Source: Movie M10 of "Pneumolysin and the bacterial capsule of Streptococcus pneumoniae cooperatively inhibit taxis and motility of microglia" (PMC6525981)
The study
The authors expose mouse microglia, in acute brain slices, in mixed cultures with astrocytes and in isolated cultures, to lysates of Streptococcus pneumoniae. They compare wild-type strain D39 with mutants lacking the toxin pneumolysin (PLY), the bacterial capsule, or both, to test what these factors do to microglial behaviour.

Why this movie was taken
It is one of a set filming primary microglia isolated from newborn C57BL/6 mouse cortex (over 98% pure), without the astrocyte layer. Here the cells receive ∆PLY lysate, which has capsule but no pneumolysin; the lysate equals 20 million CFU/ml. Companion movies show mock treatment and the other lysates. It is a single greyscale transmitted-light view with no fluorescent marker. Frames are 30 s apart, 120 frames, about 1 h; time 0 is the first image after treatment. No clock or scale bar is visible in the frames seen. The objective is not stated for this movie.

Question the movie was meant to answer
How do the shape, membrane and position of isolated microglia behave over time in this lysate?

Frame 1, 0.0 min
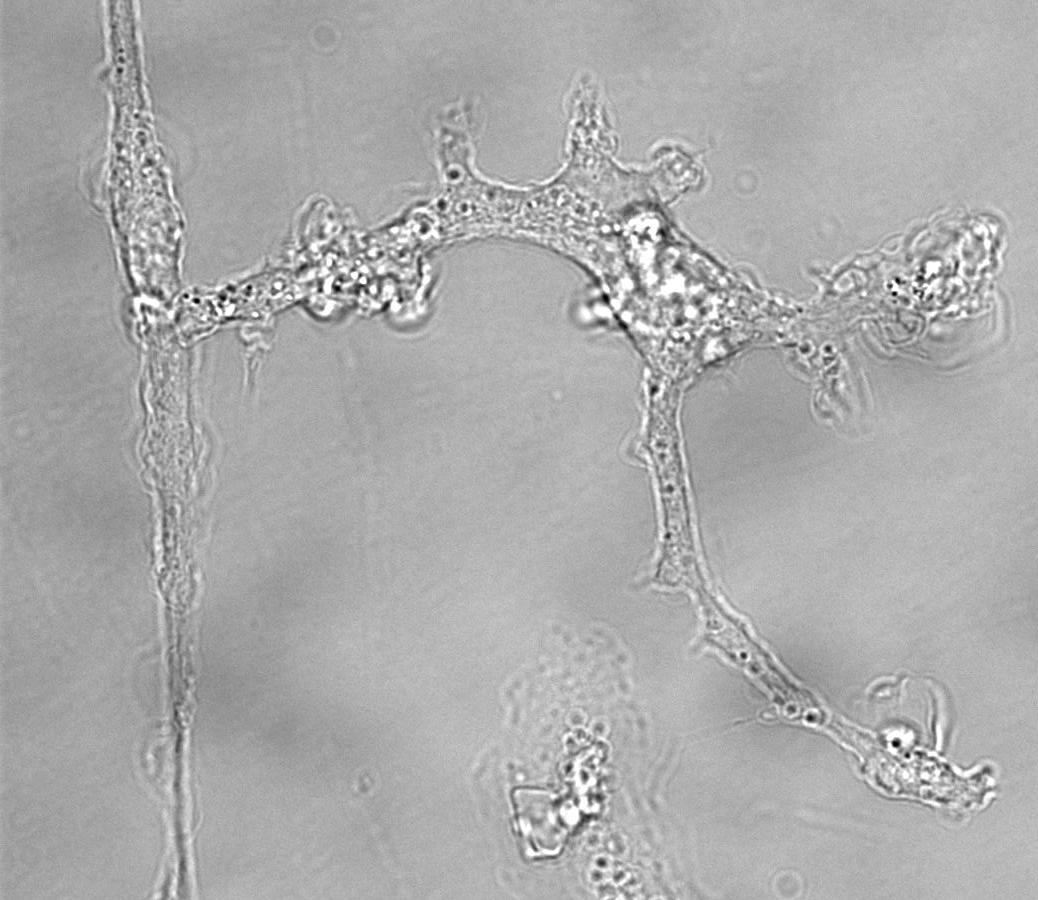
These are microglia, the brain's resident macrophages, grown alone so that any response to the lysate is their own and not relayed by astrocytes. Microglia survey by pushing out actin-driven lamellipodia and ruffles at process tips, pulling them back with actomyosin, and swallowing fluid and particles into vesicles that travel to lysosomes. Pneumolysin binds membrane cholesterol and forms pores; this lysate lacks it, so the experiment asks what capsule and the other bacterial components, such as TLR2-activating lipoproteins, do to shape, membrane and movement without that toxin.

At time 0 the cells look intact, attached and polarised. One spindle-shaped cell stretches thin processes in opposite directions, and a branched cell's process, or a separate cell lying between them, contacts its side. The branched cell keeps a thick, granule-packed body, probably rich in lysosomes and ingested material, and smooth concave edges between its arms suggest a cortex under tension between adhesions. Its arms carry round vesicles and end in frilly, thin membrane, probably ruffles. A very flat, vesicle-filled cell or cell margin lies below. I see no general swelling or large clear blebs that would suggest lysis, but a single frame cannot show which edges are moving.

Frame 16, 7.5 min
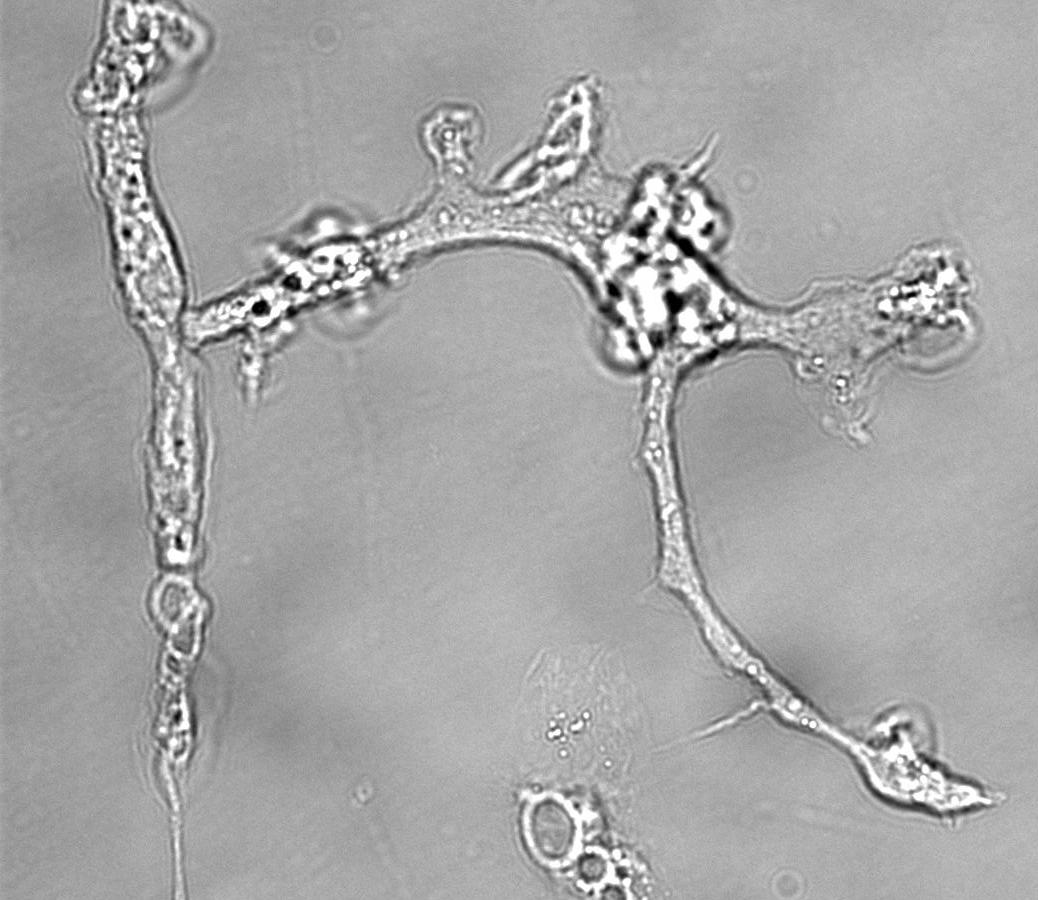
The microglia are remodelling their membrane vigorously while keeping their main arms anchored, which confirms that the frilly edges are active ruffles. On the spindle cell, folded membrane appears on the lower process within a minute. By 7.5 min folds lie further out toward the tapering tip, and others have gathered on the opposite process since about 4 min.

The branched cell raises a cup-like fold beside its body by 4-5 min, which then compacts against it. Between its upper projections a thin veil rises and thickens into a looped ruffle, while the clump on the arm facing its neighbour narrows. The arched fold at the tip of its lower process closes down into a knob, and from about 2-3 min a thin spike grows from that process toward the flat cell. Branched actin probably drives the folds outward, before actin turnover and contraction collapse them.

In the flat cell, an angular fold rounds by about 4-5 min into a smooth, closed-looking ring beside smaller vacuoles, perhaps a macropinocytic cup sealing. I see no lysis. Mock-treated microglia in the companion movie also ruffle, so ruffling alone cannot be credited to the lysate.

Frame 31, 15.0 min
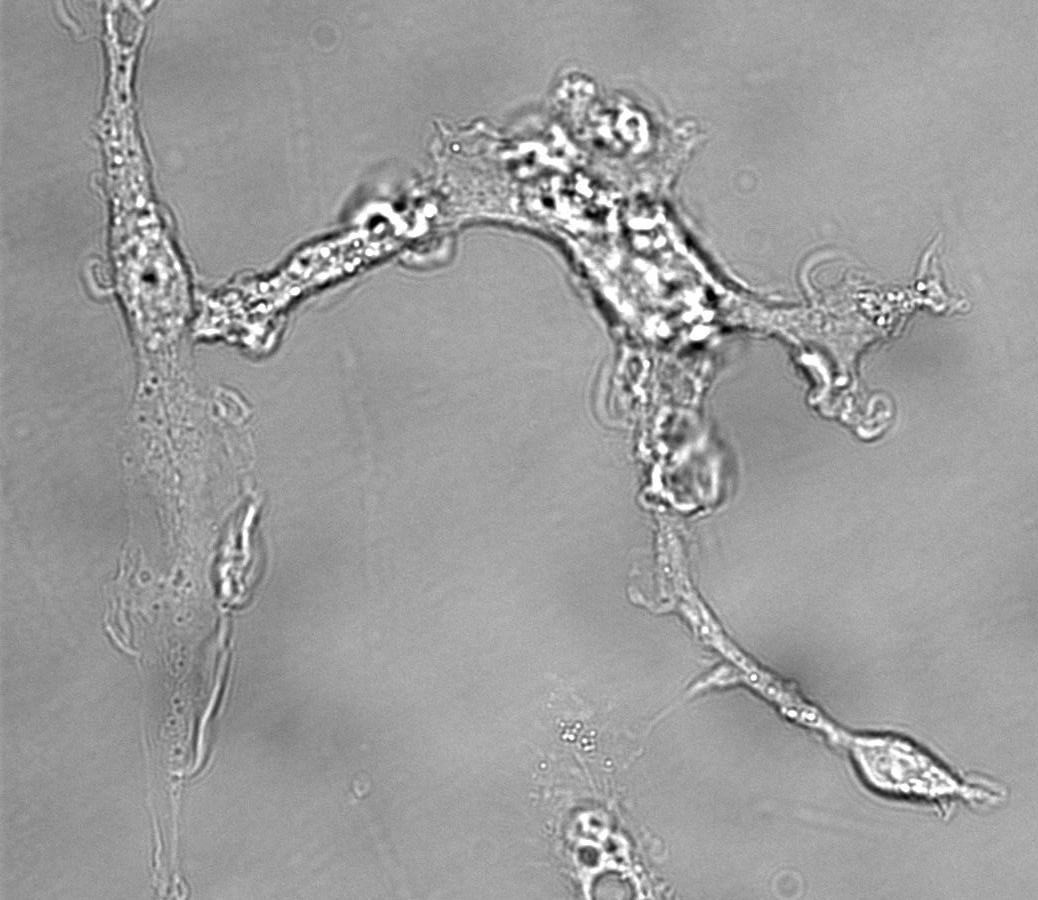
The spindle cell has turned one process into a broad lamella, the largest reorganisation so far. A thin veil emerges beside its lower process at 9 min and spreads to both sides by 11-12.5 min. Its edge then lifts and folds, leaving a ridge on the flank facing its neighbour by 15 min. Rac/Arp2/3-driven actin branching probably pushed the sheet out, with weak adhesion letting its edge curl back. Meanwhile the opposite process loses its folds and narrows, so protrusion has shifted within the cell with little displacement of its body.

The branched cell's compact body elongates into the upper veil, carrying granules with it. From about 11 min folds appear on its lower process, making a bulky ruffle by 15 min. On the bridging arm the clump lies closer to the body, yet contact with the spindle cell holds.

The flat cell's ring shrinks and fills with folds at 9 min, then breaks into a crumpled ruffle at 9.5-10 min. A large, smooth round vacuole appears beside the ruffle at 10 min and moves back toward the cell body by 15 min, so a cup has probably sealed and taken in fluid, although the separation falls between frames. The flat margin frays as it recedes. I see no lysis.

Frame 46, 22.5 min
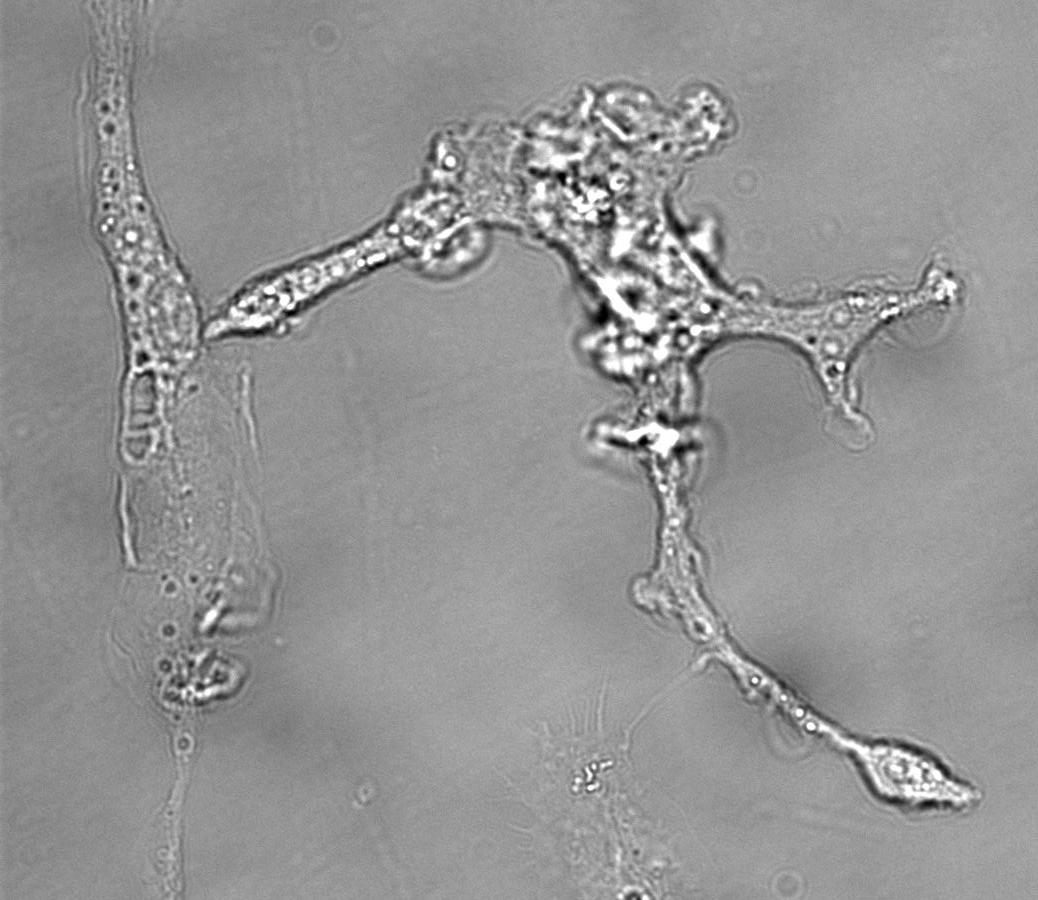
The spindle cell repeats its protrusion cycle and now appears to trap fluid as it does so. The ridge left by the first sheet moves outward along the process and reaches the tapering tip by about 17.5 min. A second veil spreads on both flanks at 19-21 min, roughly 10 min after the first, and by 22.5 min its outer end is crumpling into a clump. Just below the nucleus a flank fold rises at 19.5 min, doubles back by 20.5 min and encloses a row of large, smooth-walled compartments by 21-22.5 min. That is how a forming macropinosome looks, although the movie has no fluid tracer to show that the compartments are sealed.

The branched cell also recycles its ruffles. Its upper veil rolls into a knob by 19 min and then re-flattens. The bulky ruffle on the lower process collapses into a compact fold nearer the body, while a new one swells from the body's flank by 21 min. The bridging arm loses its frilly end yet keeps a pointed contact.

The flat cell withdraws its body, carrying a cluster of round vacuoles out of view. Straight, fine spikes stay where its margin stood, so they are probably retraction fibres. One thin strand still reaches the branched cell's lower process. I see no lysis.

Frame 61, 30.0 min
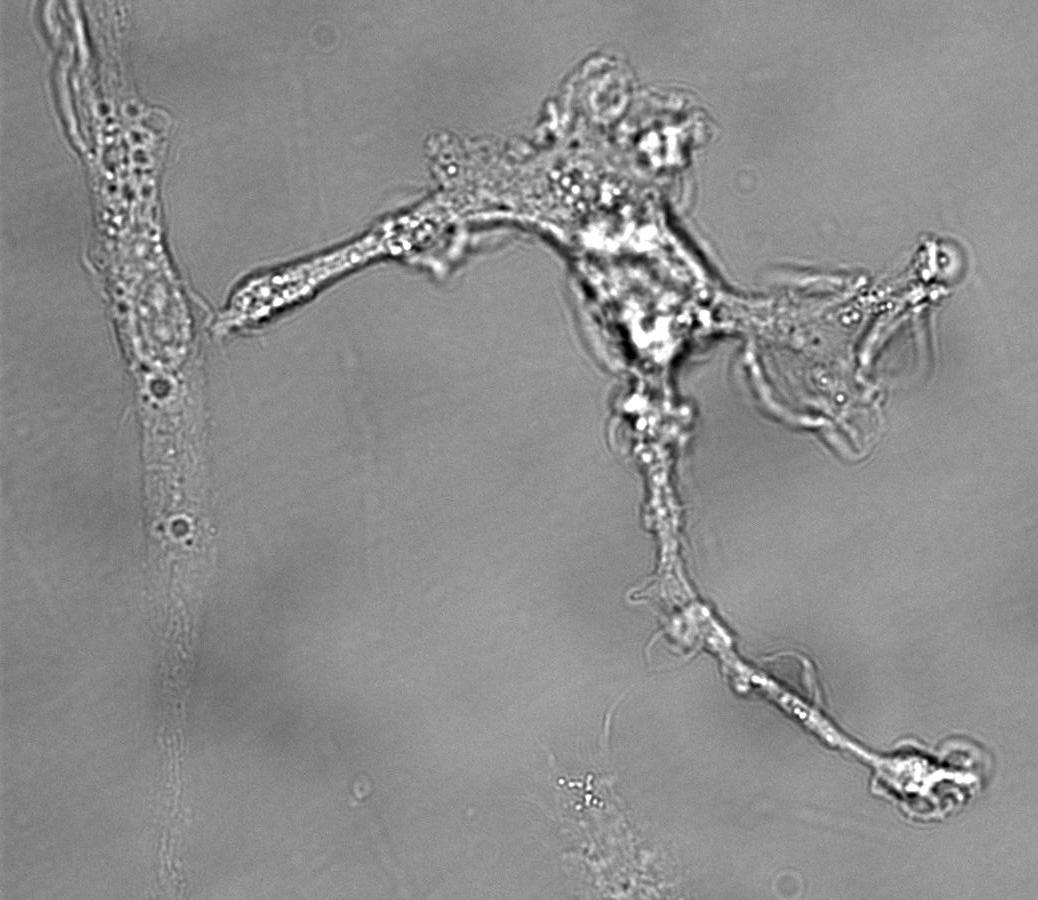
The spindle cell condenses its trapped compartments into a round vacuole while protrusion moves to its opposite process. The row of compartments below the nucleus narrows after 26 min, loses its partitions and becomes a single round vacuole by 28.5 min, which lies against the nucleus by 30 min. This is what maturing macropinosomes would do, by fusion or water loss. Small vesicles also gather where the outer clump collapsed at 24 min. One larger vesicle stands out there from 25-26 min and drifts toward the cell body.

Veils spread along the upper process at 24-25 min as the last clump below loosens into a loop and vanishes by 26 min. By 30 min folds line the upper flank above a dense cluster of vesicles, while the lower lamella is a smooth, narrow strip. The two ends perhaps compete for Rac activity or membrane.

The branched cell webs its forked arm with a veil from 25 min, whose edge is thickly folded by 30 min. A cup on its lower process collapses by 29 min as the tip begins ruffling. Its bridging arm pulls back, opening a gap to the spindle cell by 27.5 min that only fine membrane spans at 30 min. The flat cell loses most of its spikes. I see no lysis.

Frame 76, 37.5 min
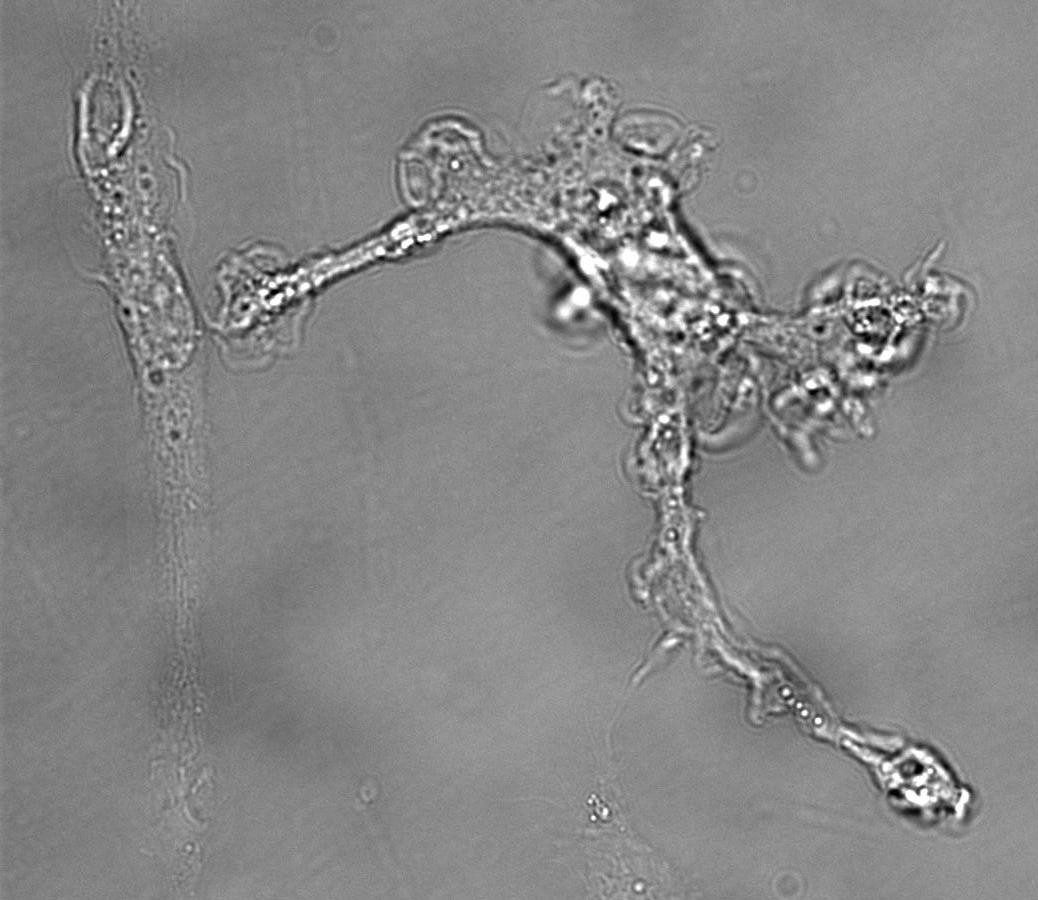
The branched cell is now folding its protrusions at several sites at once. The veil webbing its forked arm thickens at the rim from 32.5 min and crumples into dense ruffles by 36 min, while a new sheet fills the angle with the lower process by 37.5 min. A spike on its upper shoulder broadens into a veil at 35 min and curls into a cup. The tip of the lower process ruffles strongly from 31 min and comes to hold a vacuole, possibly fluid caught by those folds. The bridging arm, pointed and short of its neighbour at 32.5 min, ends in a ruffled fan that touches it again through a fine edge by 37.5 min, so this contact breaks and re-forms, probably through renewed Arp2/3 activity.

The spindle cell loses its upper folds, then raises another at 36 min that becomes a near-closed loop. Its far lower process also ruffles, weakening my idea that the two ends compete. The vacuole against the nucleus becomes smaller, and the farther large vesicle moves toward it, supporting inward transport of vesicles that appeared as folds collapsed.

The defocused blob on the branched body's concave side could be raised ruffle, bleb or debris; I see no lysis.

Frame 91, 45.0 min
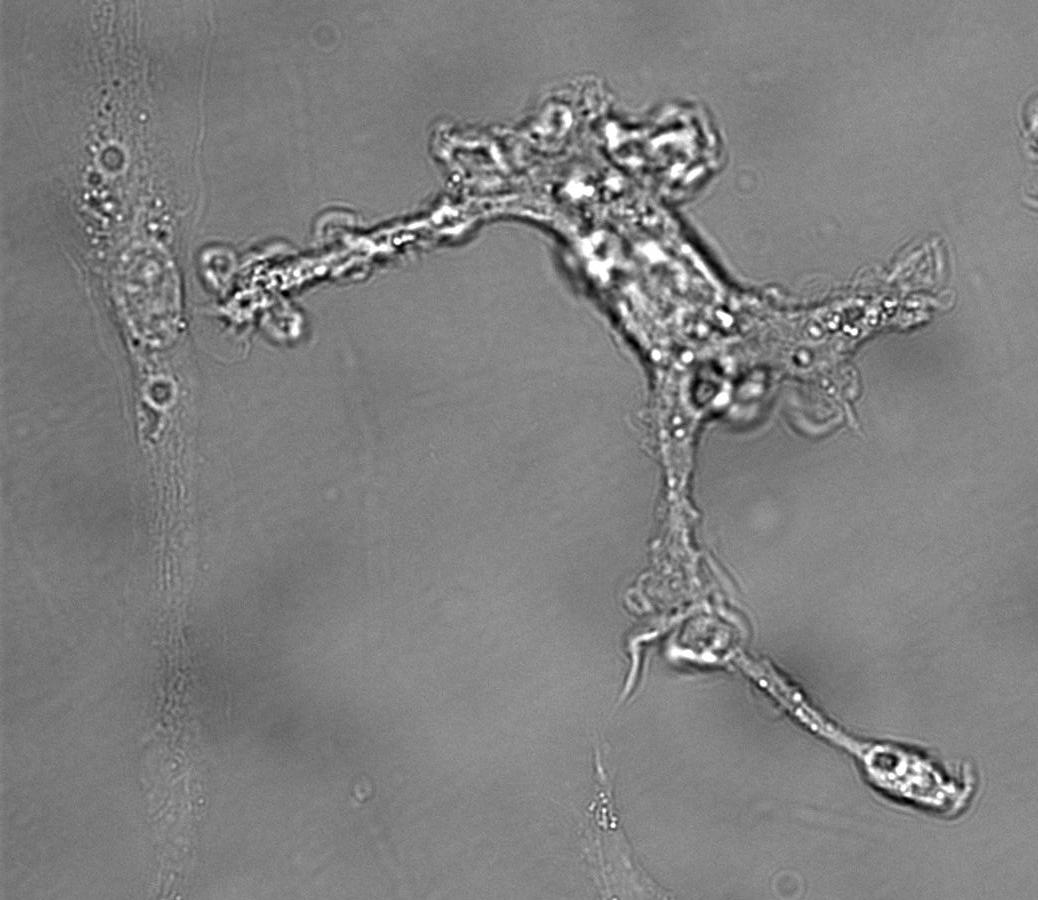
Both cells turn curled membrane into round vacuoles, which strengthens the case for macropinocytosis. In the spindle cell a round vesicle appears at the base of the upper looped fold by 39 min and remains as the loop shrinks and vanishes by 42.5 min. Below the nucleus, a flank fold curls at 40 min into a two-part loop by 41 min; one part is a round vesicle by 45 min and the other is shrinking. In the branched cell, the sheet in the angle beside the lower process curls into a thick rim by 39-40 min, tightens into a ring from 42.5 min and leaves a dark round vacuole at the body's base by 45 min. Actin-built folds probably closed around fluid, although only a fluid tracer would prove sealing.

The branched cell flattens its forked arm's dense ruffles into a thin web after 41 min; this persists at 45 min, so focus alone cannot explain it. Its upper veils spread by 42.5 min and crumple into clumps by 45 min, and a new round cup rises on the lower process. The blob on the body's concave side merges with the edge, favouring a ruffle or bleb over debris.

The bridging arm's fan touches the spindle cell at 40 min, then collapses, leaving a gap from 41 min that only fine spikes cross. I see no lysis.

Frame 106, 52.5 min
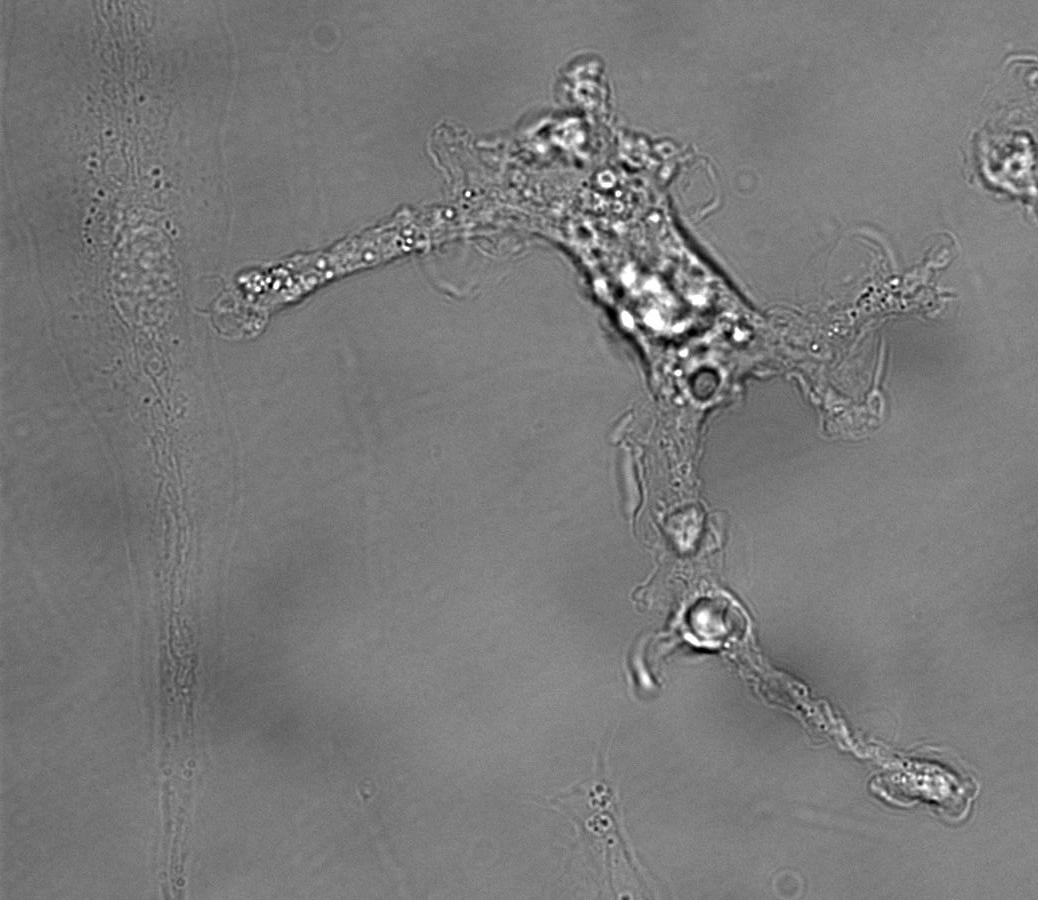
The spindle cell appears to be processing its new vesicles, which strengthens the macropinocytosis reading. The second part of the loop below the nucleus rounds up by 47 min, making a pair. The pair moves against the nucleus and shrinks, the one nearer the nucleus losing about a third of its width by 51.5 min, and the vesicle above the nucleus also looks smaller. Macropinosomes in macrophages shrink by losing ions and water (PMC9203271), so that probably explains this. Their faintness at 52.5 min coincides with a focus change and need not mean fusion or emptying.

The branched cell sends out a new wave of folding along its lower process. A loop rises at the base by 46 min and thickens by 47.5 min; folds appear progressively farther out through 51 min, and the round cup farther along stays open throughout. At the base, the vacuole formed from the curled sheet persists after the neighbouring ruffle has flattened, so it is a separate compartment and not part of that fold.

Its dense upper ruffles collapse by 49 min, though new folds follow. The bridging arm briefly touches the spindle cell again at 47 min, then replaces its spiky, folded end with a rounded lamella by 50 min. Another cell advances into view beyond the forked arm. I see no lysis.

